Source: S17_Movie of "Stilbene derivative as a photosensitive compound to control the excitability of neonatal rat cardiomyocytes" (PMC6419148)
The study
The authors grow confluent layers of heart muscle cells (ventricular cardiomyocytes) from 1-2-day-old rats and test what c-TAB, a light-sensitive stilbene compound with trans and cis forms, does to excitation waves and to voltage-gated ion channels.

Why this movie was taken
It belongs to a set (S12-S18) made by optical mapping to compare wave propagation at different concentrations of trans-c-TAB (5-30 µM) and two temperatures (given as 20 or 23°C, and 37°C). The file's caption gives only its number, so the concentration and temperature here are not known; it could also be a control without the compound. The cells are loaded with the calcium dye Fluo-4 (shown in grey, brighter when calcium rises), which is used to follow excitation. The view is a single panel through a macro-view microscope. The paper states recording at 50 frames per second, but the real time per movie frame is not confirmed, and about half of the 1000 frames are repeats. No clock or scale bar is visible.

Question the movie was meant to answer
Are there excitation waves in the cell layer under this condition, and if so, where do they start, which way do they travel and how fast?

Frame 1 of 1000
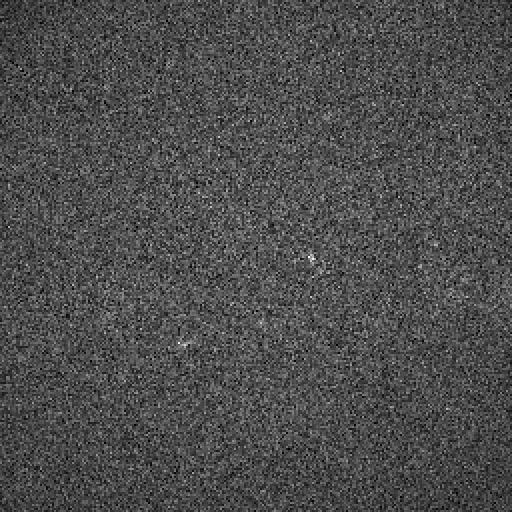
The heart muscle cells in this confluent layer form an electrical network that may already be conducting a wave on one side. In neonatal rat cardiomyocytes generally, sodium current drives the action potential upstroke, and gap junctions pass current to the next cells and bring them to threshold. L-type calcium channels then open, and the entering calcium releases more from the sarcoplasmic reticulum. Fluo-4 reports that calcium rise, so a wave should appear as a travelling bright band, trailing the voltage front slightly. Pumps and exchangers then clear the calcium while the channels recover from inactivation, leaving refractory tissue behind the front.

Trans-c-TAB is being tested as a brake on this cycle: if it reduces the excitatory currents, waves should slow, fail or break up. The related compound trans-azoTAB suppresses sodium and calcium currents and increases potassium current in these cells (PMC4807758). The dose and temperature here are unknown, and this could be an untreated layer.

Fluo-4 is low over most of the layer, which fits resting, diastolic calcium, but a loose cluster of slightly brighter cells lies between the central spot and the right edge. These could be cells in a calcium transient or simply dye-rich ones; one grainy frame cannot tell. The bright spots near the middle are probably dye-rich, rounded or calcium-overloaded cells, and nothing marks them as pacemakers.

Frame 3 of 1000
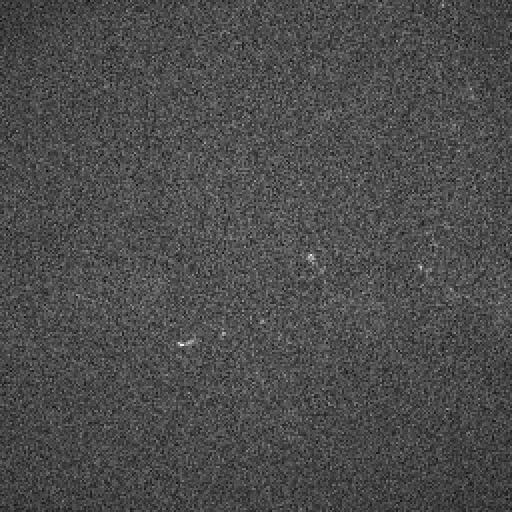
A group of cells between the central spot and the right edge is probably in a calcium transient, so excitation seems to be under way rather than absent. As the image grain settles, the Fluo-4 signal of these cells stands out more clearly, including a bright pair level with the central spot, and a few cells near the upper right edge are also above rest. The rest of the layer, including the whole left half, is at resting calcium. This step probably holds only one new exposure, so neither direction nor speed can be read, and dye-rich cells remain possible until the group is seen to move or fade.

The central spot and a short elongated one keep their positions. Their sharper look goes with lower grain across the whole field, so it is not evidence of rising calcium. The cells around them stay dim, so there is no sign that these spots are driving their neighbours to threshold.

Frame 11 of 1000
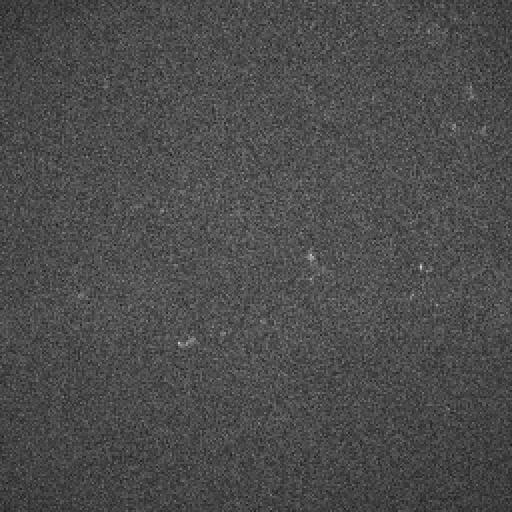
Excitation is probably moving inward from the right edge, with a second site of activity starting at the top. Cells a little inward of the first group gain Fluo-4 signal, while those nearest the right edge begin to fall back, the order expected when each cell recruits the next and then clears its calcium. Another cell near the upper right edge lights up, and a few cells at the top edge on the right side rise too. The interval probably holds about four new exposures, so the direction is still provisional, and the two sites could be parts of one curved front entering from beyond the corner or two separate waves.

The bright pair level with the central spot stays lit with this group, so it probably belongs to the wave rather than to fixed debris. The elongated spot and the central spot show no change beyond flicker, and their neighbours stay at rest, so they are not sources. The lower right and the left half remain quiet.

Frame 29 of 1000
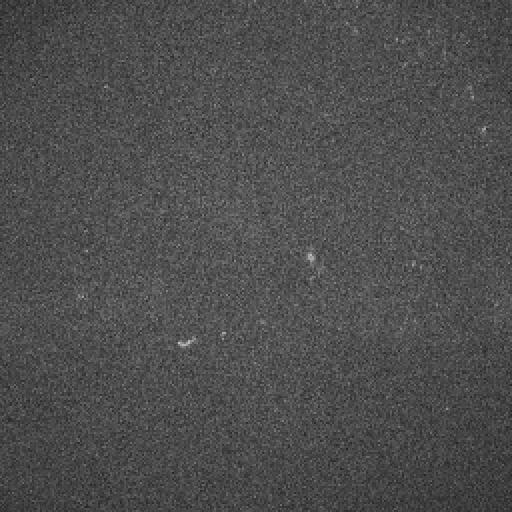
The wave is advancing inward through the right part of the layer, and the tissue behind it is recovering. Cells nearest the right edge return to resting Fluo-4 levels during this interval, while those one step farther inward stay lit. The bright pair level with the central spot fades steadily, after being lit since the start; its calcium is being cleared mainly by sarcoplasmic reticulum uptake and sodium-calcium exchange, if it follows the usual course. A cell near the upper right edge completes most of its rise in the same interval.

At the top, activity moves downward: the cells at the edge are lit first, and a band just below them then joins. The layer therefore holds two advancing groups, one inward and one downward, which could be arms of one front from a source beyond the upper right or separate waves. Only about nine new exposures separate these frames, roughly 0.2 s if 50 per second holds. Excitation is not blocked in this region, though the lower right and the left half remain at rest.

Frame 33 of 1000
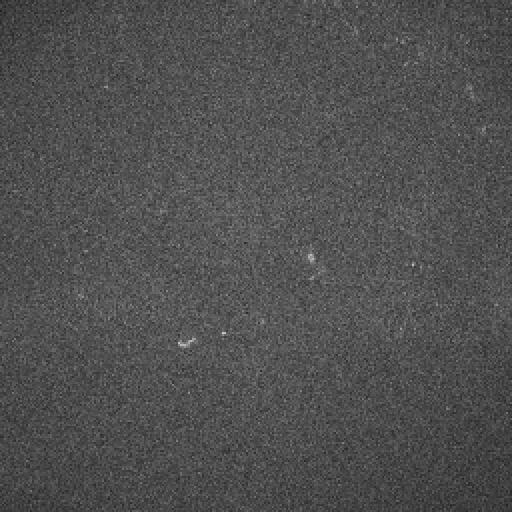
The two active groups carry on with little change over this very short step, probably two new exposures. Cells between the central spot and the right edge remain lit in Fluo-4, while the next cells inward are only about to be recruited. In the upper right, the band below the top edge gains slightly as the top-edge cells begin to level off, continuing the downward spread. The right-hand pair and the cell near the upper right edge keep dimming, as expected for cells recovering after a transient.

The whole field also brightens by about 5 percent within a few exposures, in every quarter at once, including the quiet left half. A conducted wave would need far longer to cross the layer at the pace of these groups, so this is more likely a change in illumination than a calcium rise. The central and elongated spots recruit no neighbours.

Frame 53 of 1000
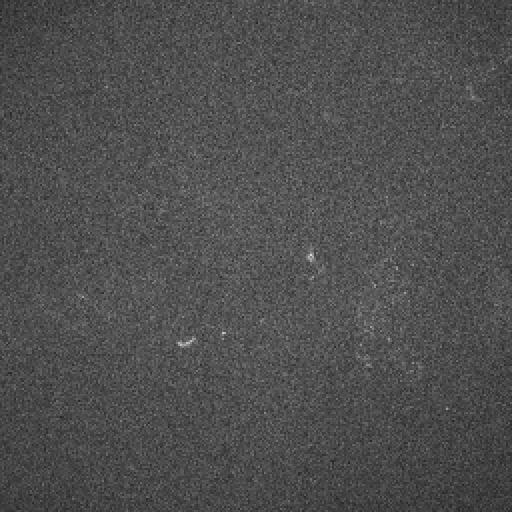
The excitation wave now moves inward and then turns down the right-central layer, recruiting cells that had been at rest. Fluo-4 rises first in cells between the central spot and those lit earlier, then in others progressively lower, ending with two small clusters side by side at the leading edge, while the earlier cells dim. Individual speckles hold their positions for several exposures as new ones join, so this is recruitment of successive cells rather than moving debris or flicker. The inward advance is about 0.4 field widths per second if 50 exposures per second holds.

The upper-right group also keeps moving down from the top edge, separated from the main group by dim tissue.

The patchiness could mean that only some cells release much calcium, or that noise hides dimmer neighbours. Reduced excitability under trans-c-TAB would fit, but so would low temperature or uneven dye. The origin lies outside the view or before the recording, and without a scale the absolute speed cannot be given.

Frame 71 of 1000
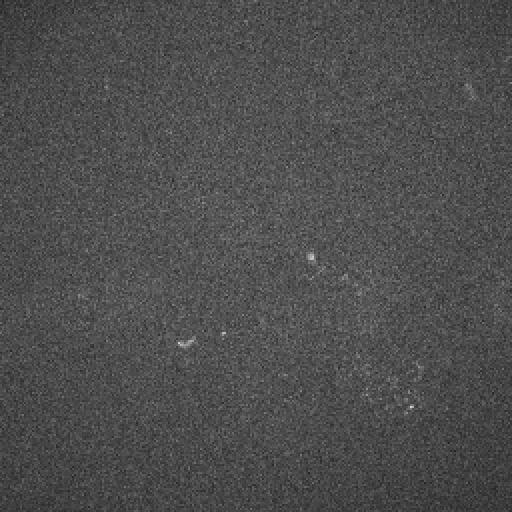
Excitation is still passing from cell to cell down the right-central part of the layer, and calcium is already falling behind it. The Fluo-4 speckles beside and below the central spot's level sink into a faint haze, while new ones join along the lower edge of the patch, ending with a bright point there. The leading edge advances about one fifteenth of the field width over perhaps nine new exposures. This order of rise and recovery fits a wave better than static dye-rich cells.

A few cells between the patch and the central spot also brighten late and stay lit, so activation may be spreading sideways too, though too sparsely to call it a turning front or re-entry.

The upper-right group thins to a few late cells toward the right edge, and the rest of the layer stays dim, with no continuous front. Reduced sodium or L-type calcium current, through trans-c-TAB or cooling, could leave such a slow, patchy wave, but weak coupling, or noise hiding dim transients, would look similar.

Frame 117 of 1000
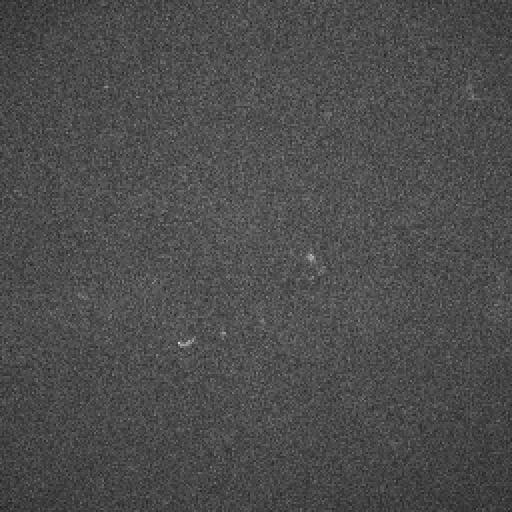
The weak wave has probably reached the end of its visible path: cells in the lower right-central layer are recruited a little further, then all return to resting calcium. The Fluo-4 speckles first spread sideways along the leading edge, then narrow to a downward-pointing group whose lowest cells fade last, still short of the lower edge of the view. The bright cell at the earlier front stays lit for roughly a dozen new exposures, about 0.25 s if 50 frames per second holds. That fits a calcium transient cleared mainly by sarcoplasmic reticulum uptake and sodium-calcium exchange.

The front may have failed because too few excited cells supplied current to resting neighbours, which reduced sodium current would favour. Uneven coupling, the edge of the responsive tissue, or a continuing wave hidden by noise could look the same, so trans-c-TAB block is not shown.

Most of the late-lit cells between the patch and central spot also fade without recruiting others, which weakens my suggestion of sideways spread there.

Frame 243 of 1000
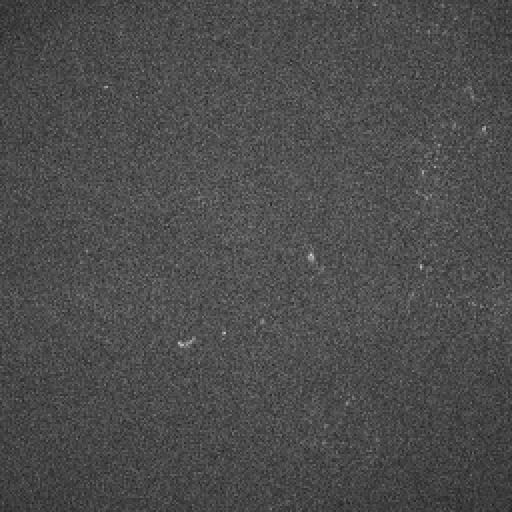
After a quiet pause of roughly 0.6 s, if 50 frames per second holds, the layer is excitable again, and waves enter it from three sides. At the right edge, Fluo-4 rises first in cells somewhat above the central spot's level and then in others lower along that edge. From both, activation moves inward as the edge cells recover, so by the current frame the lit cells form a broken band in the right part of the layer. The right-hand pair fires with this band, as it did at the start, which confirms it as excitable tissue on the path.

A separate group starts at the top edge about 0.4 s after the right-edge entry, and is moving down. It could be another arm of the same front.

A third wavelet begins at the bottom edge near the midline at almost the same time as the right-edge entry. It climbs into the lower right-central layer and now thins out there, close to where the first wave died. Tissue near the lower border can therefore be excited, which weakens my suggestion that responsive tissue ended thereabouts.

Patchy recruitment fits reduced excitability from trans-c-TAB or cooling, but weak coupling or undetected dim cells could look similar. Most of the left half stays at resting calcium, and the central and elongated spots lead nothing.

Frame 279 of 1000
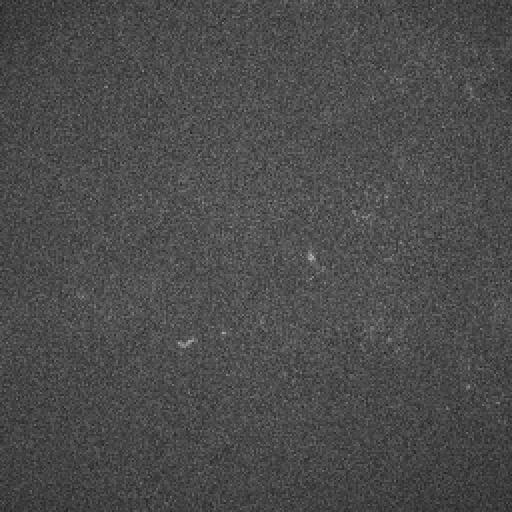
Excitation is still spreading inward through the right part of the layer, with calcium rising in new cells while it falls in those recruited earlier. The band of Fluo-4 speckles that entered from the right edge gives way to fainter clusters nearer the central spot, one above its level and one below it, where a sparse group is just joining. These are probably pieces of one patchy front, since they move inward together. This favours onward spread over re-entry, as no group is seen turning back. Another small group lights near the right edge in the lower right, away from the main band.

In the upper right, activity from the top edge continues downward as a separate arm.

The inward front advances at about 0.3 field widths per second at 50 frames per second, close to the earlier wave's pace. That repeatability points to a stable conduction limit, perhaps reduced sodium or calcium current, cooling or weak coupling.

The wavelet from the bottom edge fades in the lower right-central layer with no visible successor, so propagation may fail there or become too dim to detect.

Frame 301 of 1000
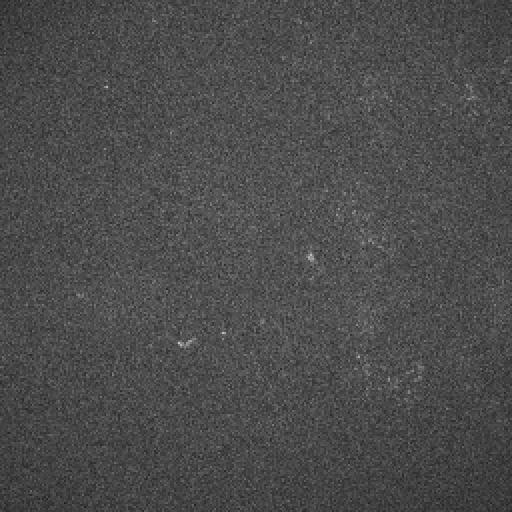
The front that came in from the right edge is now turning down the right-central layer. The sparse group below the central spot's level dims while cells below and to the outer side light up, first as two small clusters, then joined into a shallow arc. That edge advances about one tenth of the field width over roughly 11 new exposures, a pace similar to before. The wavelet that had climbed from the bottom edge was already gone, so these cells are recruited from above rather than from below.

A second part of the front, above and beside the central spot, recruits cells inward. Its earliest cells stay lit, so a calcium transient here probably lasts at least 0.2 s at 50 frames per second. Higher still, the group from the top edge keeps moving down and reaches the upper end of this band.

For a few exposures, lit cells form a broken line from the upper right to the lower right-central layer. That arrangement favours one long, patchy front over several waves following each other along one path. Conduction is therefore slowed or patchy at most, not blocked, in this part; whether trans-c-TAB contributes remains unknown.

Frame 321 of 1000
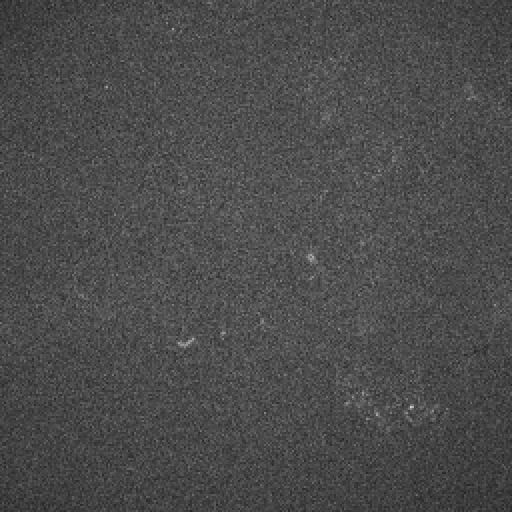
Excitation is still moving through the lower right-central layer, but its front is now spreading sideways more than advancing. Cells just below the earlier arc raise their Fluo-4 signal in the first part of the interval; the lowest edge then almost stops while new cells join on both flanks and those behind dim. A bright cell at this edge lights up and stays lit to the end of the interval, so its calcium has not yet been cleared. A widening front, where each active cell must supply more resting neighbours, could slow like this, as could poorly coupled or less excitable tissue.

Higher up, the group that came from the top edge moves down and inward, above the central spot. The group beside the central spot fades without a clear successor farther inward. It may have failed or entered tissue too dim to follow. A trans-c-TAB effect cannot be separated from these causes.

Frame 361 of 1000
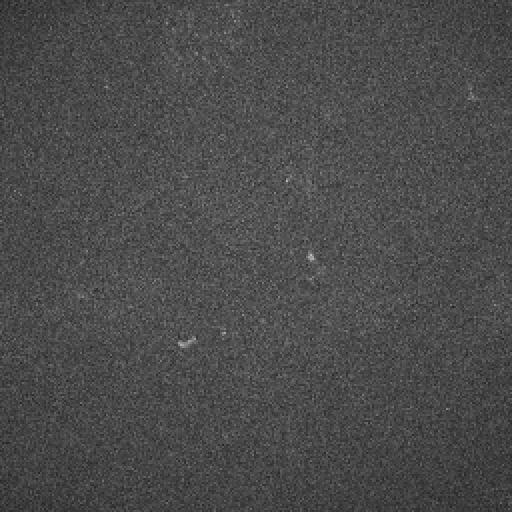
The wave in the lower right-central layer has probably ended, while another enters the upper left, which had been silent. In the lower group, Fluo-4 speckles advance slightly, narrow to a downward-pointing tip and fade without a successor. The first wave ended in much the same place and shape. Such repetition favours a fixed local cause, such as weak coupling, less responsive tissue or dim detection near the border, over chance failure. The sideways spread was only a brief phase before this narrowing.

At the top edge, left of the midline, cells light up in a broad patch, and others below join as the topmost begin to dim. This front moves inward at about 0.26 field widths per second at 50 frames per second, somewhat slower than the waves on the right. Its source probably lies beyond the view.

Above the central spot, a faint group also shifts downward and inward, so at least two regions still conduct. A single long, patchy front could link them, but dim tissue separates them; a trans-c-TAB effect remains untested.

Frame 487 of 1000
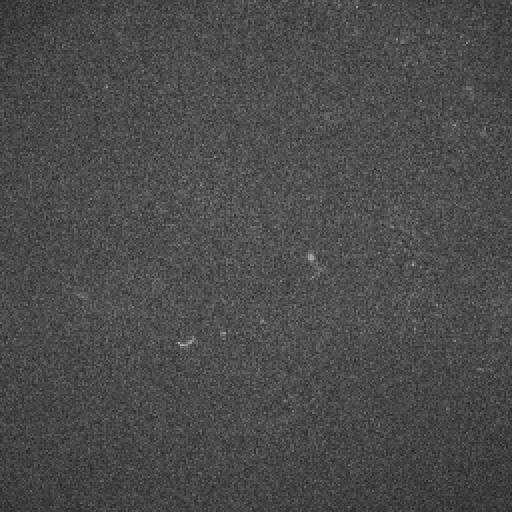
The layer passes through a very brief quiet phase, and a new excitation wave is now entering from the right edge. Before that, the upper-left patch shrinks to a short streak a little farther in and fades, with no clear successor: that wave either failed or became too dim for Fluo-4 to show. The right edge itself had been at rest for more than a second by then.

The new activity begins at the right edge, first above the central spot's level and then, about 0.3 s later at 50 frames per second, also at and just below that level. Cells farther inward then join while the edge cells dim, advancing about 0.34 field widths per second, much as before. As in the previous episode, another group starts at the top edge nearly 0.5 s after the right-edge entry and moves down into the upper right, so it is an arriving front and not a branch running upward.

The same right-edge cells fire about 2.3 s after their last activation, which suggests a recurring source beyond the right edge, either a pacemaker or a re-entrant circuit. The tissue recovers between waves, so excitation is not blocked here, though a trans-c-TAB effect on its strength remains untested.

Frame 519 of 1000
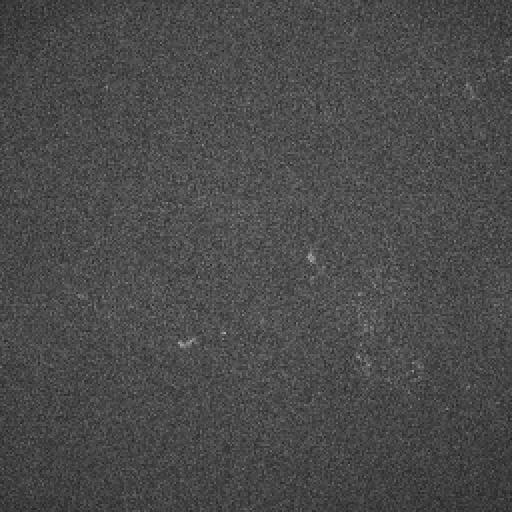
The wave in the right-central layer has turned downward and is again recruiting cells along the path used earlier. Fluo-4 speckles level with the central spot fade while others below and slightly inward light up, and the lowest now form two small clusters ahead of a fainter haze of recovering cells. The edge advances about one eighth of the field width over roughly 16 new exposures, so the pace is unchanged.

Many of these same cells fired about 2.3 s earlier, at 50 frames per second, and again about 2.3 s before that, in the first wave. This strengthens the case for successive waves from a recurring source, but does not distinguish a pacemaker from re-entry. The repeated route suggests fixed differences in coupling or excitability guide it.

The upper-right group has moved further down and toward the right edge and is now fading without a clear successor, leaving a few lit points there. Whether trans-c-TAB slows this conduction remains unknown.

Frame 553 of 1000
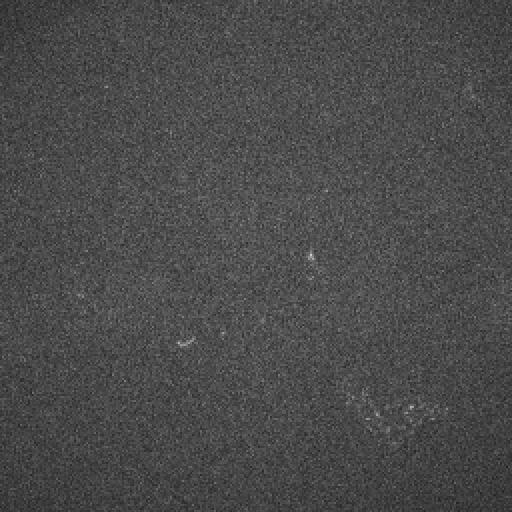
The excitation wave probably keeps travelling down the lower right-central layer, and its separate pieces now form one curved front. The two leading cell clusters are joined by newly lit cells below and between them, and their edge becomes a downward-bulging, V-like band of Fluo-4 speckles. It advances about one ninth of the field width over roughly 17 new exposures, so conduction is still slow. The cells behind return to resting calcium, leaving a thin active band, as expected for a wave followed by recovering tissue.

One cell on the outer arm brightens strongly, stays lit for several exposures and then dims. Earlier waves lit a similarly bright cell near here, so it may be the same one responding again, a strong calcium releaser rather than a pacemaker, since the front was already arriving. A sparse line of cells toward the central spot also lights late and fades, much as in the first wave. This repetition favours fixed local differences in coupling or calcium release, without excluding a trans-c-TAB contribution.

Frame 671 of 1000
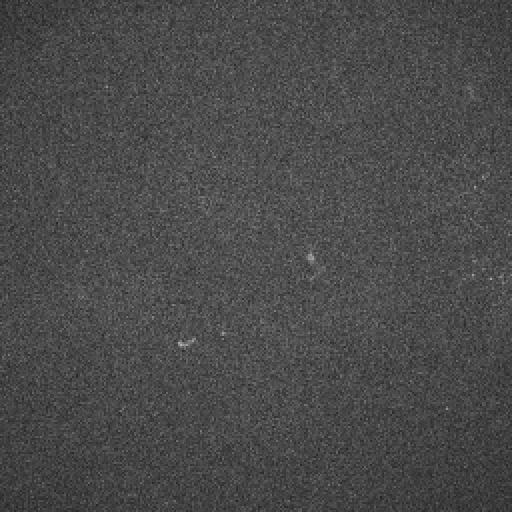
The lower right-central wave has died out, and after a pause the layer is being excited again from the right edge. The V-shaped front shrinks to a few faint cells near its tip, then disappears short of the lower border. Earlier waves ended in much the same place, favouring a fixed local limit on conduction or detection.

Apart from a few cells that light briefly in the lower right corner, Fluo-4 then shows no travelling group for about 0.6 s at 50 frames per second, enough for this tissue to regain excitability. Cells next light at the right edge, above the central spot's level. By the current frame others are active slightly below that level, while a sparse upper group persists. This order fits downward spread along the edge, although dim tissue separates the groups.

This third similar entry, about 2.3 s after the previous one, strengthens the case for a recurring source outside the view. Pacemaker firing and re-entry remain possible; regular timing would not distinguish them. Whatever the treatment, excitation is not fully blocked here.

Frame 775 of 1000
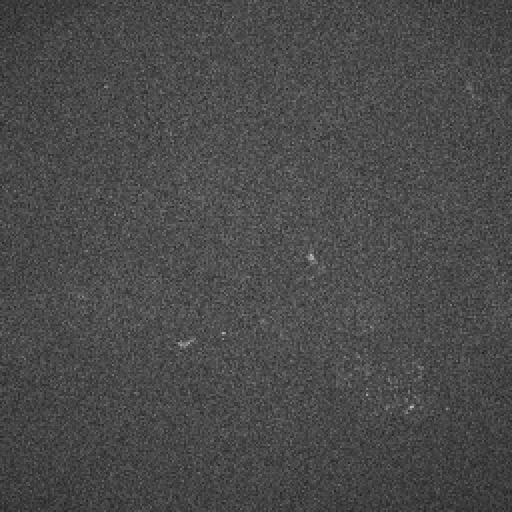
The recurring wave completes another pass into the lower right-central layer, while a different wavelet crosses the bottom. At the right edge, Fluo-4 speckles shift inward and slightly down, then thin to a few cells; after this nearly dark gap, cells below the central spot's level light up. Two clusters form, then a downward-bulging front with one strong cell. The same cells fired about 2.4 and 4.7 s earlier at 50 frames per second, and the edge still advances at about 0.34 field widths per second. This repeatability favours a steady source and a fixed, slow route, though the gap leaves the link from the edge inferred.

Before that, cells near the bottom edge, around the midline, raise calcium, then higher ones do, making a small upward wavelet that fades. A similar one crossed this area about 4.8 s earlier, but not during the pass between, so this route may respond to only some waves. My suggestion that tissue near the lower border is generally unresponsive or undetectable is therefore weakened; weak coupling could still stop waves there. Residual refractoriness is a poorer explanation, since the wave before this one stopped in the same place with no bottom wavelet ahead of it.

The upper-right group again moves down from the top edge and fades. Any trans-c-TAB effect remains untested.

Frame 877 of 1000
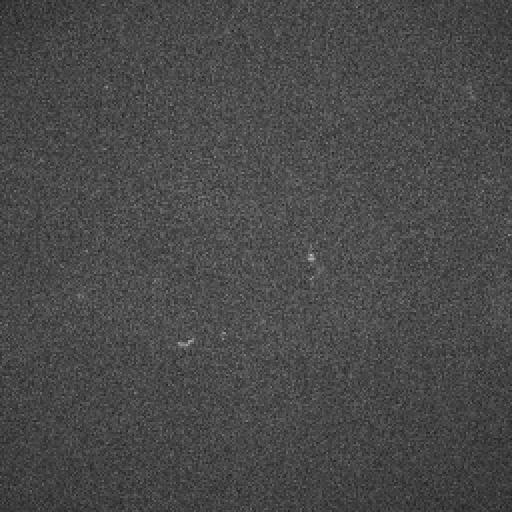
The wave in the lower right-central layer has died out again, and after a silent stretch the next one is just starting. Its two clusters first extend into a V-shaped front like the one about 2.4 s earlier, if 50 frames per second holds. The tip advances about one twentieth of the field over some eight new exposures, then only about half that before the last few faint cells fade, still short of the lower border. This slowing before the end fits a front whose excited cells supply too little current to the tissue ahead, though a dimming signal could also hide its later progress.

No travelling Fluo-4 group follows for about 0.5 s. With entries spaced about 2.3 s apart, such a pause is expected between waves and is not evidence of block by trans-c-TAB. In the current frame a few cells at the right edge, above the central spot's level, are beginning to rise together at the site where earlier waves entered, so this is probably the next entry. The central and elongated spots persist through the silence, so they follow neither the waves nor their source.

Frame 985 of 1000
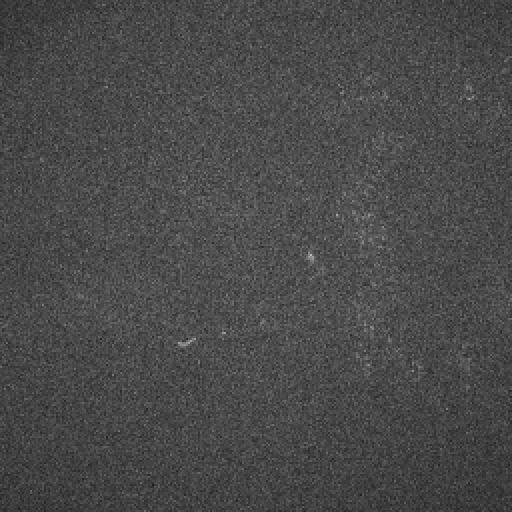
The layer is being excited again from the right edge, and the activity has grown into a front about as long as the longest seen before, in the pass near frame 291. Cells at that edge, above and around the central spot's level, raise their Fluo-4 signal first; others slightly lower and farther inward follow as the first dim. A separate upper-right group starts at the top edge and moves down to join the upper end. By the current frame, lit cells form a patchy band down much of the right-central layer, its lower end bending back toward the edge. Tissue nearer the edge has returned to low calcium.

The band's inner edge advances about one fifth of the field over some 36 new exposures, the familiar slow pace. This inward movement, and the band linking groups I had treated as separate or failed, suggest they can be parts of one broad, partly invisible front.

This fourth such entry, about 2.3 s after the last at 50 frames per second, supports a recurring source beyond the view. Conduction persists here; whether trans-c-TAB slows it remains unknown.

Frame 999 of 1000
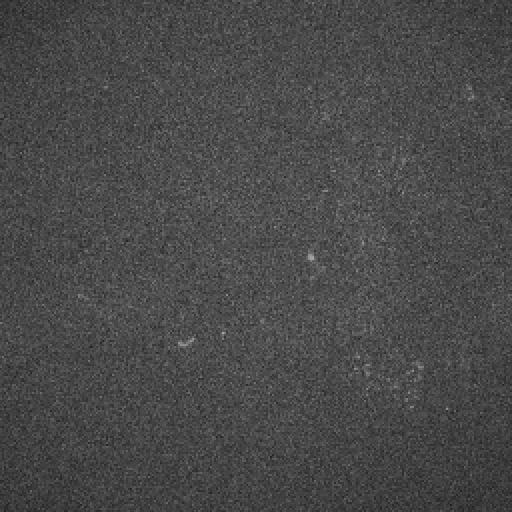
The wave is on its usual path down the lower right-central layer again, while calcium is being cleared from most of the long band above. The two cell clusters at the band's lower end are joined by newly lit cells between and below them, and the outer side leads. This edge advances about one fifteenth of the field over some seven new exposures, in line with earlier passes.

The band's middle fades to scattered Fluo-4 speckles with no clear successors inward, and only a small upper group may have moved further in. The broad inward front I described at frame 985 therefore continues clearly only at its lower end; elsewhere it fails or becomes too dim to follow.

Because the band reached these clusters, the link from right-edge entry to this path is better supported. The same cells fired about 2.3 s earlier, at 50 frames per second, which fits a recurring source outside the view, pacemaker or re-entrant. Waves persist here, but absolute speed and any trans-c-TAB effect remain undetermined.

